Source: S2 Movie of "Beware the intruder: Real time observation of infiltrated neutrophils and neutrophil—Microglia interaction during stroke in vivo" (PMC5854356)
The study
The authors induce a small cortical stroke in mice by photothrombosis (Rose Bengal injection plus green laser light through a cranial window) and use intravital two-photon microscopy in anaesthetised animals to study neutrophils and microglia in the affected brain.

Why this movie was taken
It follows microglia and neutrophils together, 24 h after photothrombosis, in a bone marrow chimeric mouse. Microglia express eGFP (CX3CR1-eGFP, green); neutrophils come from Catchup IVM donor marrow and express tdTomato (shown in magenta). The movie caption names C57Bl/6 recipients, but the methods describe CX3CR1-eGFP recipients for green microglia. White, where it appears, is an Imaris calculation of zones where the two cell types touch. Single panel; images every 5 s for 2 min (24 frames). Printed clock runs from 0 to 2 min, beside a colour bar for time. Scale bar 10 µm.

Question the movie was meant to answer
How do microglia and neutrophils behave relative to each other over this period, in position, shape and movement, and does any contact between them occur or change?

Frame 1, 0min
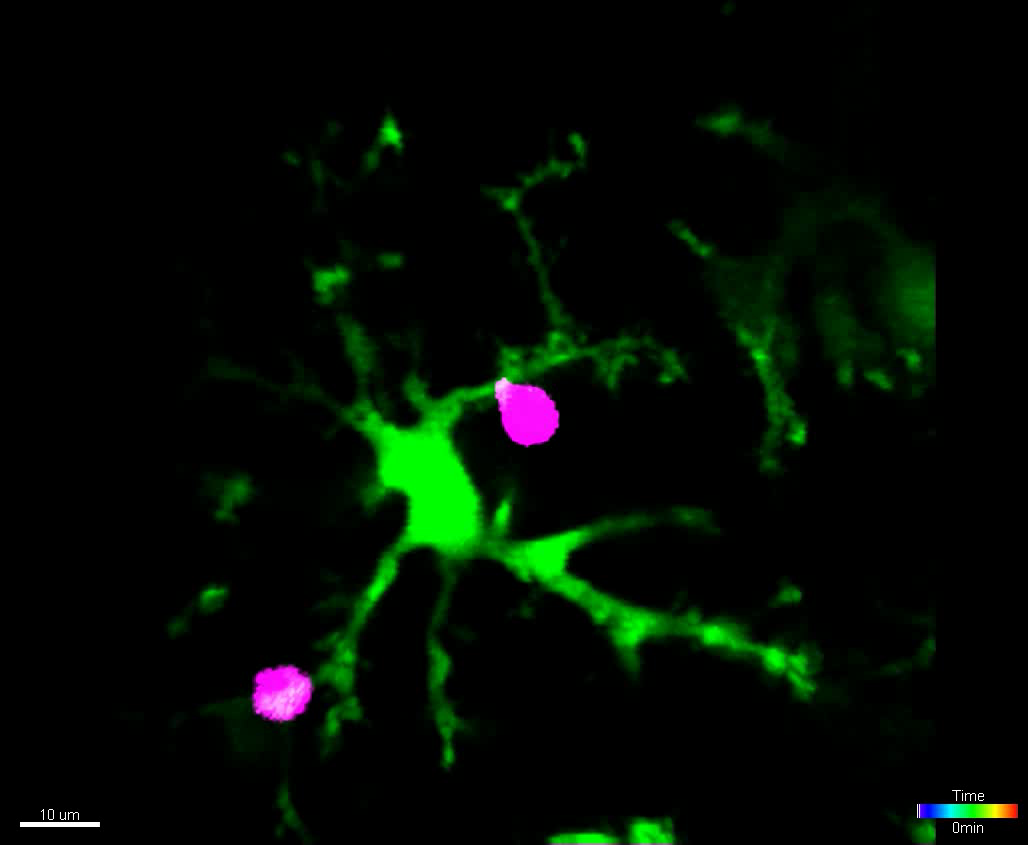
The frame centres on one resident microglial cell, its CX3CR1-eGFP filling a thick soma and branches that reach some 30 µm into the tissue, the longest about 50 µm. Microglia normally hold their somata still while actin-driven process tips extend and retract over minutes, sampling the parenchyma and converging on damage signals such as ATP. Neutrophils are normally kept out of brain tissue. After a stroke they arrive from the blood, crawl quickly by amoeboid movement, and may release proteases and oxidants that harm neurons. Here, 24 h after photothrombosis, the experiment asks whether microglia engage these invaders. Because tdTomato marks donor marrow neutrophils and the eGFP cell is presumably a radioresistant host cell, the two populations can be told apart.

At the start, the microglial cell is still branched rather than amoeboid, though its stout primary processes and large soma suggest partial activation. Two neutrophils, each about 7-8 µm across, lie within its territory. One is pear-shaped, its narrow tip meeting a primary process near the soma, where the contact zone is small. The other is round, beside the end of a lower process, with calculated contact spread over much of its face, probably against faint processes above or below. A single frame cannot show which cell made either contact.

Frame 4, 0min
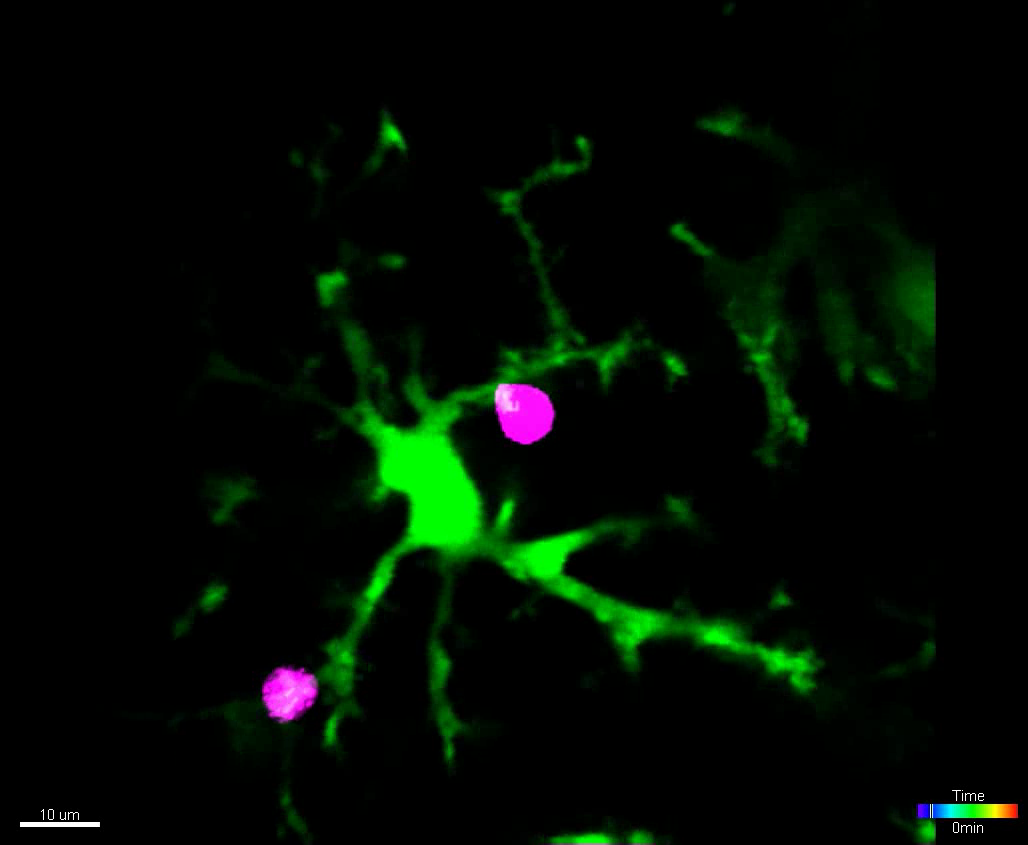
Over these roughly 15 s, the neutrophil near the soma rounds up against the primary process. Its narrow tip is drawn into the body, turning the pear into a blunter cell, and calculated contact spreads from that tip to a patch about 2-3 µm across on the same side. Crawling neutrophils constantly rebuild their cortical actin, so the tip was probably a short protrusion or tethered tail that actomyosin contraction pulled in. The process beside it barely moves, so the neutrophil's reshaping probably accounts for much of the change, although limited depth resolution could hide a thin microglial branch.

The other neutrophil shifts about 1 µm toward the lower process and keeps broad contact. That is slow for a freely crawling neutrophil and does not show whether it crawls or is pulled. The microglial soma stays fixed, while a few fine distal tips thin or shift, consistent with ongoing surveillance. Neither neutrophil has been visibly enclosed.

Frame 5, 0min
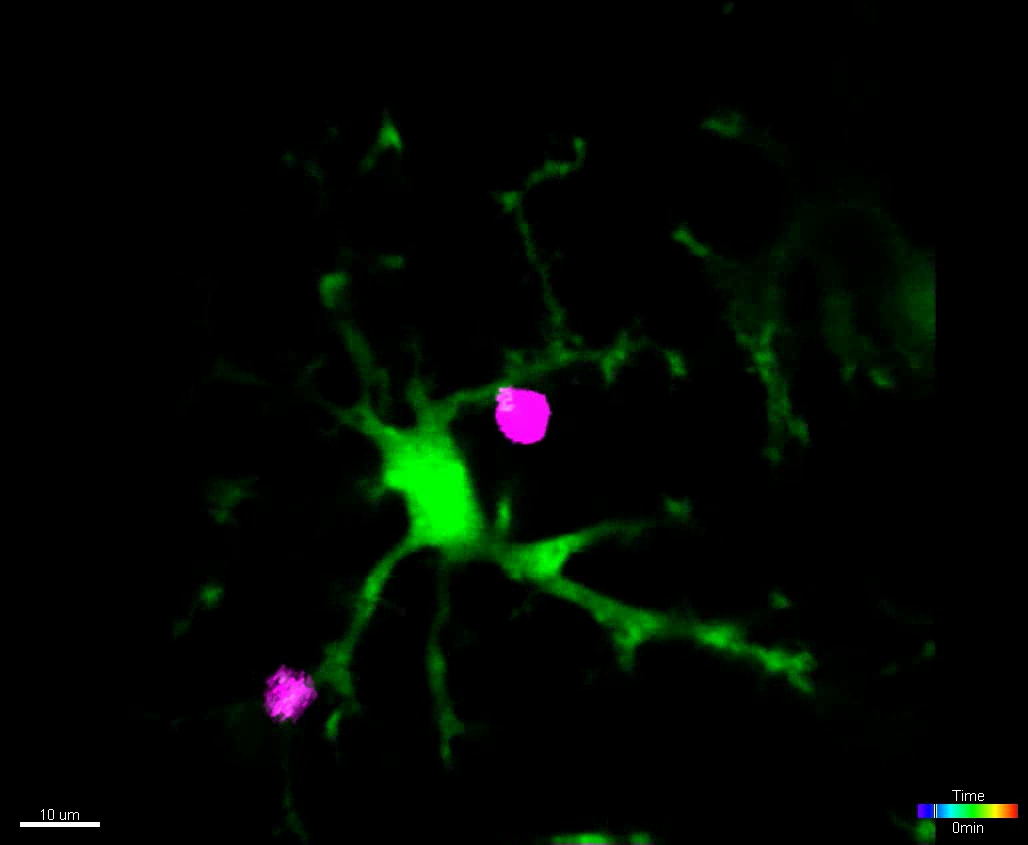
Both neutrophils stay close to where they were over these roughly 5 s, and neither contact is broken. The neutrophil near the soma still touches the primary process on the same side, but its calculated contact shrinks by about a third, to a patch about 2 µm across, and the corner there looks blunter. It shows no leading edge, as a crawling cell probably would by now, so this one is probably pausing or held. The neutrophil by the lower process keeps contact, but that contact becomes much fainter and patchier, without clear displacement.

The microglial soma and main branches hold their positions. eGFP drops by about a quarter across the whole cell and its neighbours at once, and tdTomato drops in both neutrophils in the same step, most in the lower one. A loss shared by two reporters in different cells points to focus or excitation, and could by itself shrink the neutrophil outlines and the calculated contacts. This step therefore shows neither further neutrophil contraction nor that the microglial cell is letting go.

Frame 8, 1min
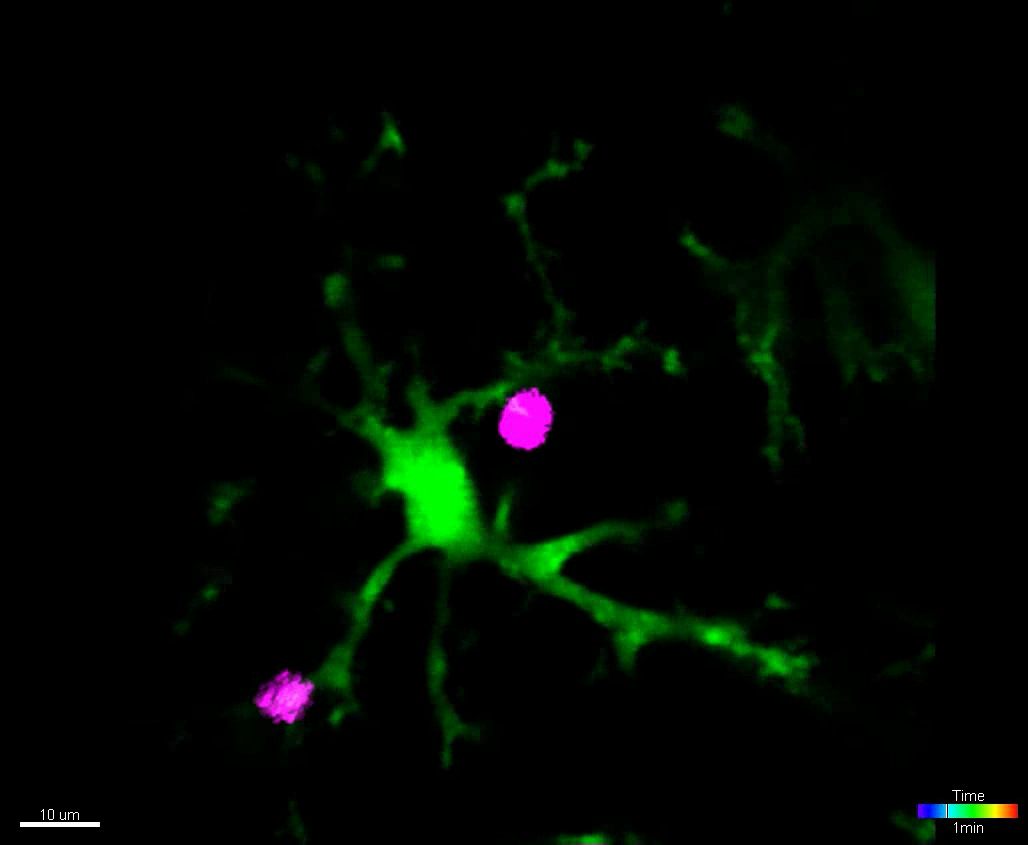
The contact near the soma is weakening as the neutrophil reshapes against the primary process. Over about 15 s (the clock has only just rounded up to 1 min), calculated contact fluctuates, spreads along the side facing the process, then narrows to a thin streak of less than half its starting area. The neutrophil loses its last corner there, becomes slightly oval and shifts by roughly 0.8 µm, mostly parallel to the soma. eGFP in the thinner processes is steady, so overall dimming explains this loss less well than before. Cortical contraction, probably with some loss of adhesion, would fit, but the process beside it drifts the same way by about half that distance, so active crawling is not shown.

The lower neutrophil moves roughly half a micrometre away from its process while keeping broad, patchy contact, which weakens the idea that it is being steadily pulled in. The fine twig beside it shortens by about 1-2 µm, probably through actin remodelling or a slip out of focus. The microglial soma stays put, and no process visibly wraps either neutrophil.

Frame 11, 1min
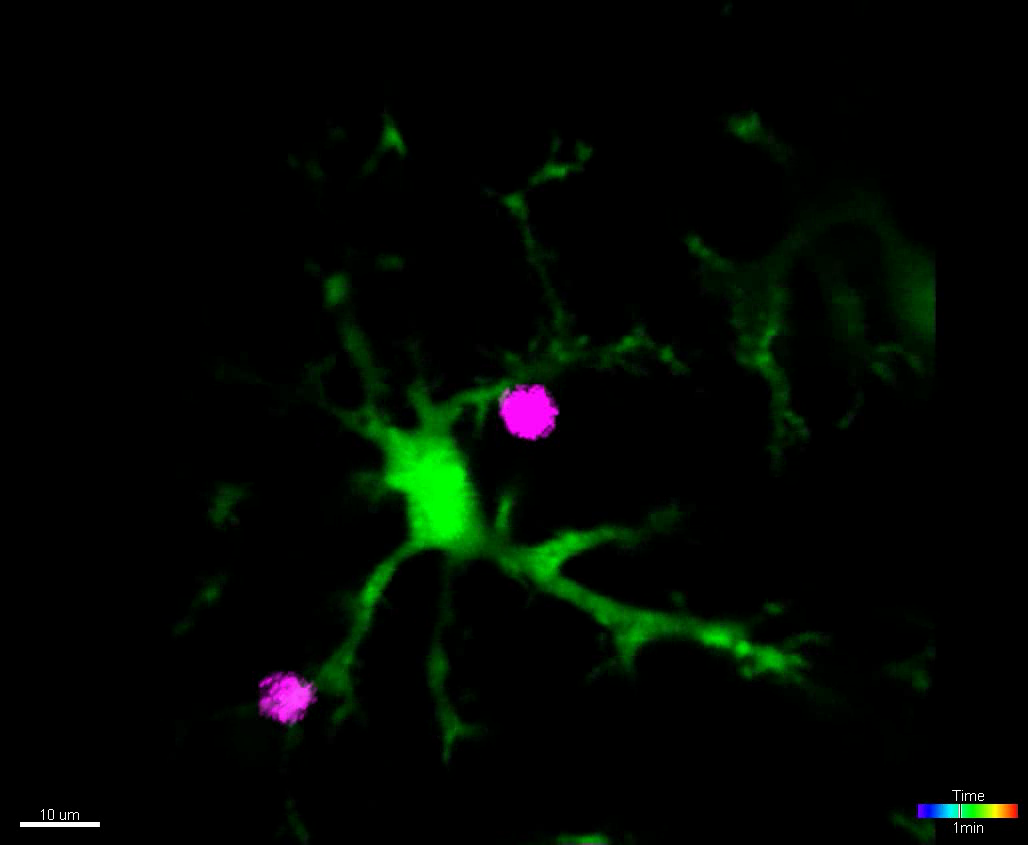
The neutrophil near the soma almost loses its contact with the primary process, but it is not leaving. Over about 15 s its calculated contact thins to a line, disappears, then returns as a speck at the corner nearest the process. Meanwhile the cell changes from oval to nearly round, its far edge drawing in by about 1 µm, so its centre shifts up to 1 µm toward the process, which itself stays still. Contact is thus lost without separation. Cortical contraction, or a small change in depth or overlap, could explain that better than crawling off.

The microglial cell shows a short spur, roughly 2-3 µm long, from the primary process beside this neutrophil. It is probably an actin-driven filopodium, although a branch could have moved into focus, and it does not reach around the neutrophil. Fine twigs also appear at the far end of the lower branch. In the neighbouring eGFP cell, a thin curved twig shows beyond a branch end, nearly 6 µm of it within about 10 s. Damage-directed processes were measured at only about 1.2-2.6 µm per minute (PMC6513965), so this one probably came into focus or filled with eGFP rather than grew. Changes in fine branches are not confined to neutrophil contacts.

The lower neutrophil keeps broad, patchy contact and barely moves.

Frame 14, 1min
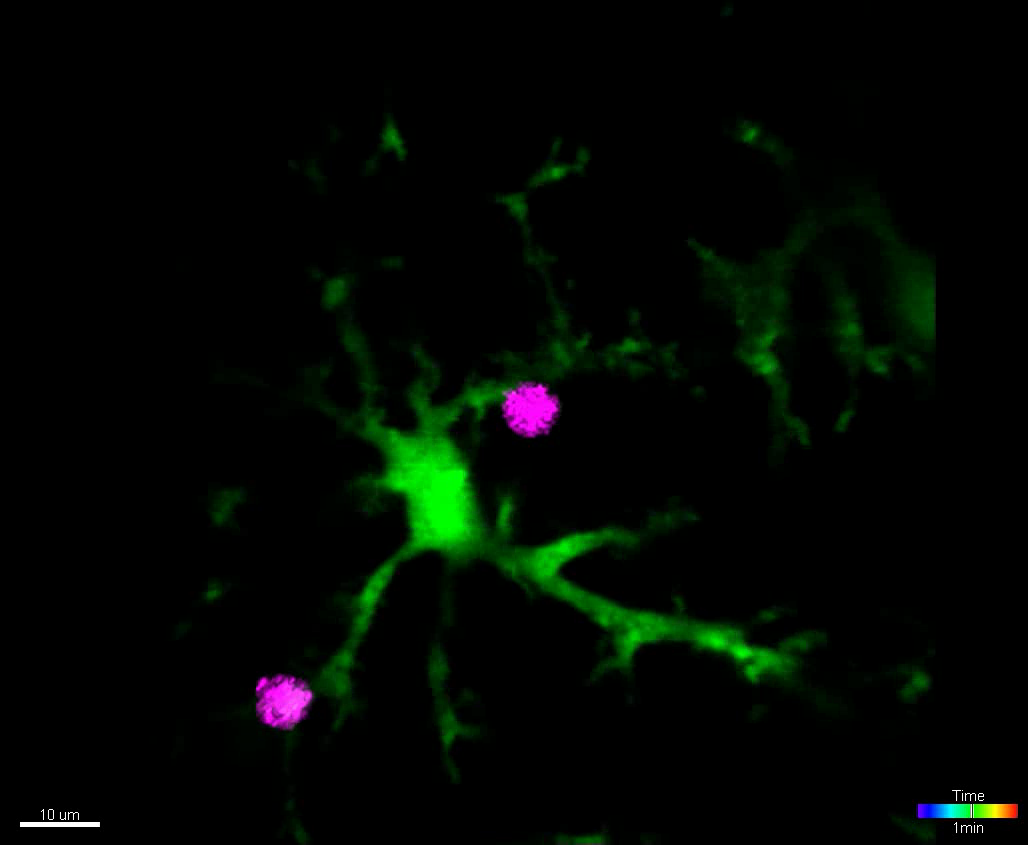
The neutrophil near the soma briefly reconnects with the primary process through a small point of its own membrane, then lets it go. Over the first 10 s a tip about 1-2 µm long projects from the corner facing the process, broad at first and then narrower, with calculated contact confined to it. By 15 s the tip is gone, the cell is round again and almost no contact remains. An actin-driven protrusion or a stretched adhesion pulled back by cortical contraction would fit. Because its centre hardly moves, this looks like probing or tethering in place, so the earlier loss of contact was not a final release.

The microglial spur beside it shortens slightly but persists, and does not grow around the neutrophil. Away from both neutrophils, the thin process below the soma gains about 2 µm at its tip, nearly all of it within 10 s. That is several times faster than the 1.2-2.6 µm per minute measured for damage-directed processes elsewhere (PMC6513965), so a segment moving into focus is at least as likely as filopodial extension.

The lower neutrophil drifts roughly half a micrometre further from its process but keeps broad contact, so it is neither being drawn in nor clearly crawling away.

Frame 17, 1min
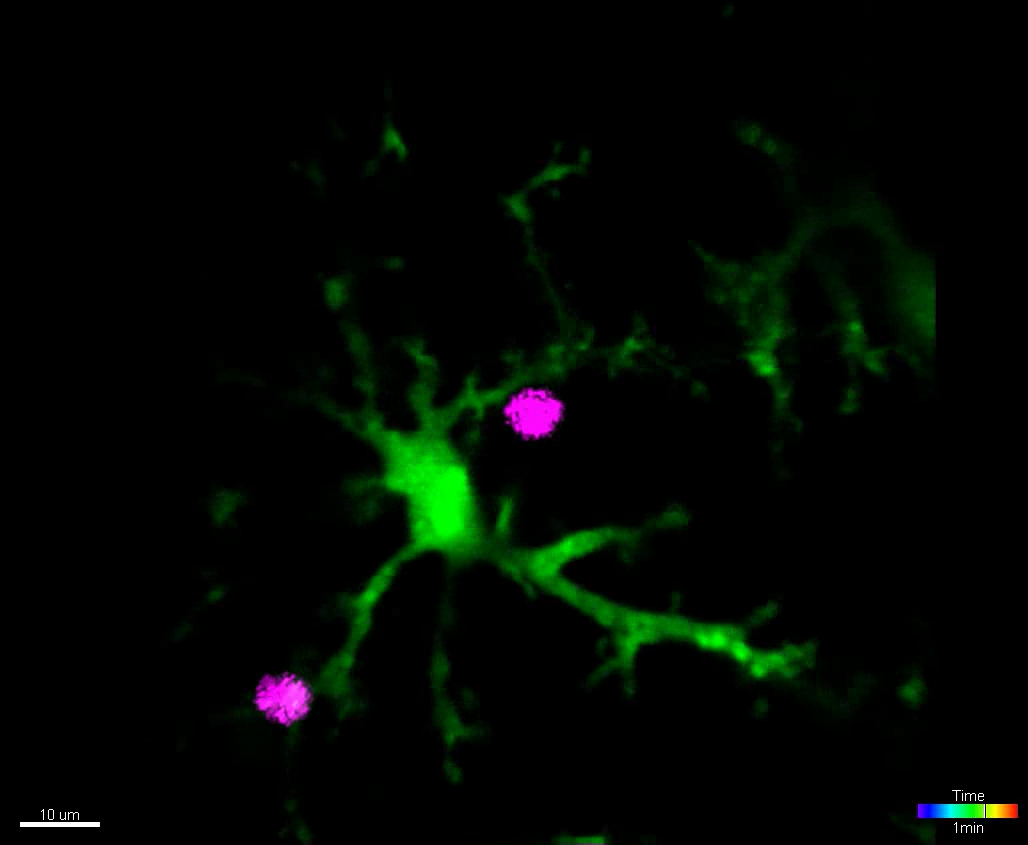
The neutrophil near the soma now loses its remaining contact with the primary process, and this time a narrow gap opens between them. Over about 15 s the last specks of calculated contact at its corner vanish and do not return. Its centre shifts roughly half a micrometre away, while the cell flattens slightly into an oval lying along the process, with no leading edge or tail. Loss of adhesion with cortical contraction would fit better than crawling off, though the gap is near the resolution limit and the cell has reconnected before.

The microglial cell does not pursue it. A short spur, roughly 2 µm long, grows from the primary process nearby but points away from the neutrophil, probably a filopodium engaged in ordinary surveillance. Distal twigs of the lower branches also sharpen, perhaps partly through focus.

The lower neutrophil stays in place beside its process with broad, flickering contact, so the two encounters are diverging within one microglial territory.

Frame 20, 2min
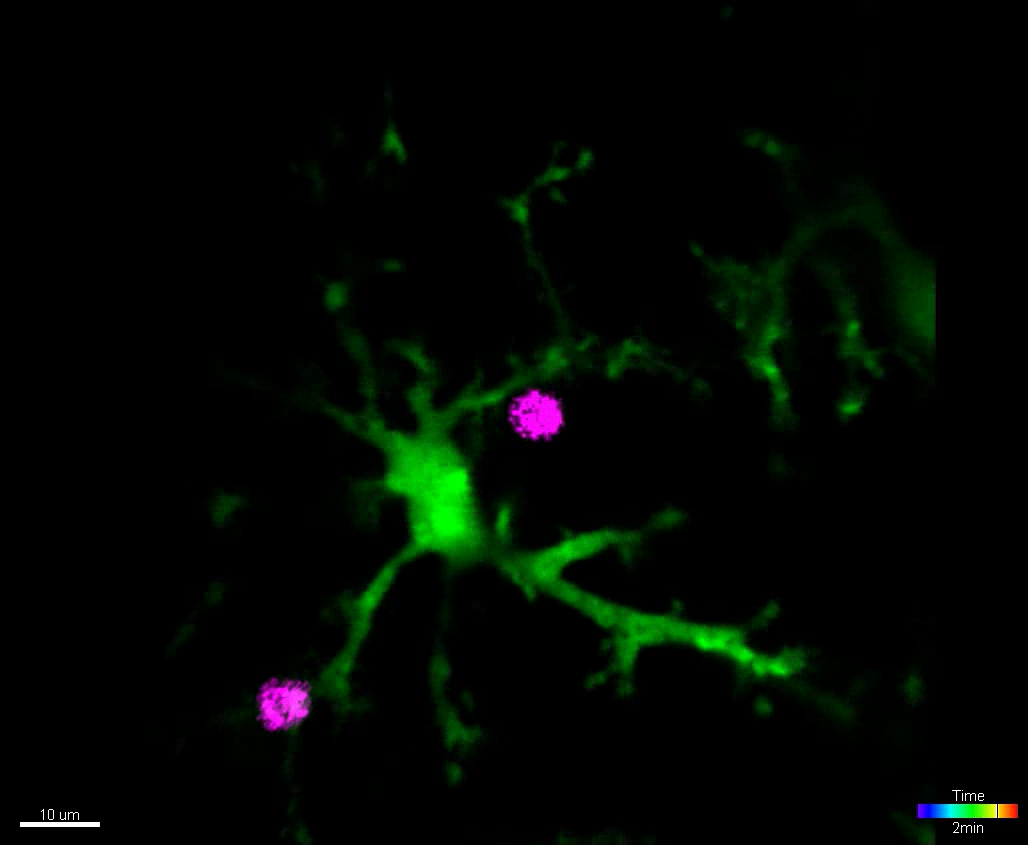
The neutrophil near the soma stays detached, which supports a real release rather than another brief lapse. Over about 15 s it shows no calculated contact, rounds up from its flattened shape and moves about half a micrometre, while the gap to the primary process widens slightly. With no leading edge, it looks like a cell at rest under cortical tension, not one crawling away.

The microglial cell starts to take back the short spur it had just grown from that process: the spur thins and loses about half its eGFP signal while the rest of the cell stays as bright, although a faint trace still stands. Actin disassembly in a short-lived filopodium would explain this, although the spur could be leaving the focal plane. Soma and main branches hold still, so the cell neither follows nor re-engages this neutrophil.

The lower neutrophil shifts about half a micrometre along and slightly away from its process tip, and its contact becomes fainter and patchier. Its tdTomato signal, and that of the other neutrophil, also becomes patchier, so part of that loss may be imaging. Contact persists, with no sign of engulfment.

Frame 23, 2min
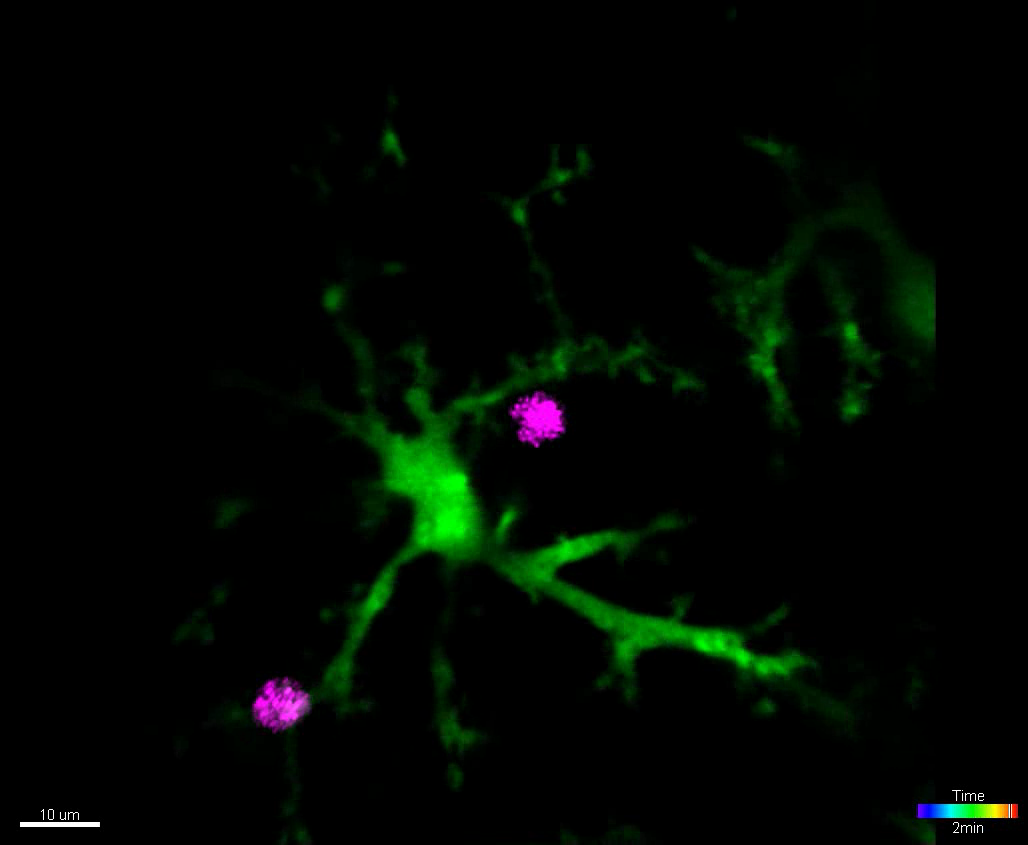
The two encounters stay different to the end of this interval: the neutrophil near the soma remains free, while the lower one keeps touching its process. Over these roughly 15 s the freed neutrophil shows no calculated contact and shifts about half a micrometre further from the primary process. Its outline roughens slightly without a leading edge, so this could be passive settling or tissue drift as easily as crawling.

The lower neutrophil keeps its contact mainly on the side facing the process tip. The thick end of that process now lies about 3 µm away, and a thin eGFP stalk bridging the space becomes clearer. The neutrophil lengthens toward the stalk for a single frame, then rounds up again; this may be a brief cortical protrusion or a stretched adhesion, but is too short-lived to be firm. The stalk could be a process tip extending after the neutrophil or one drawn out as the neutrophil drifts away. It neither wraps the cell nor pulls it in.

The microglial soma and main branches hold still while fine twigs are remodelled, including away from both neutrophils. Contact can therefore end without visible engulfment or pursuit, although two minutes cannot exclude later uptake of the neutrophil still held.

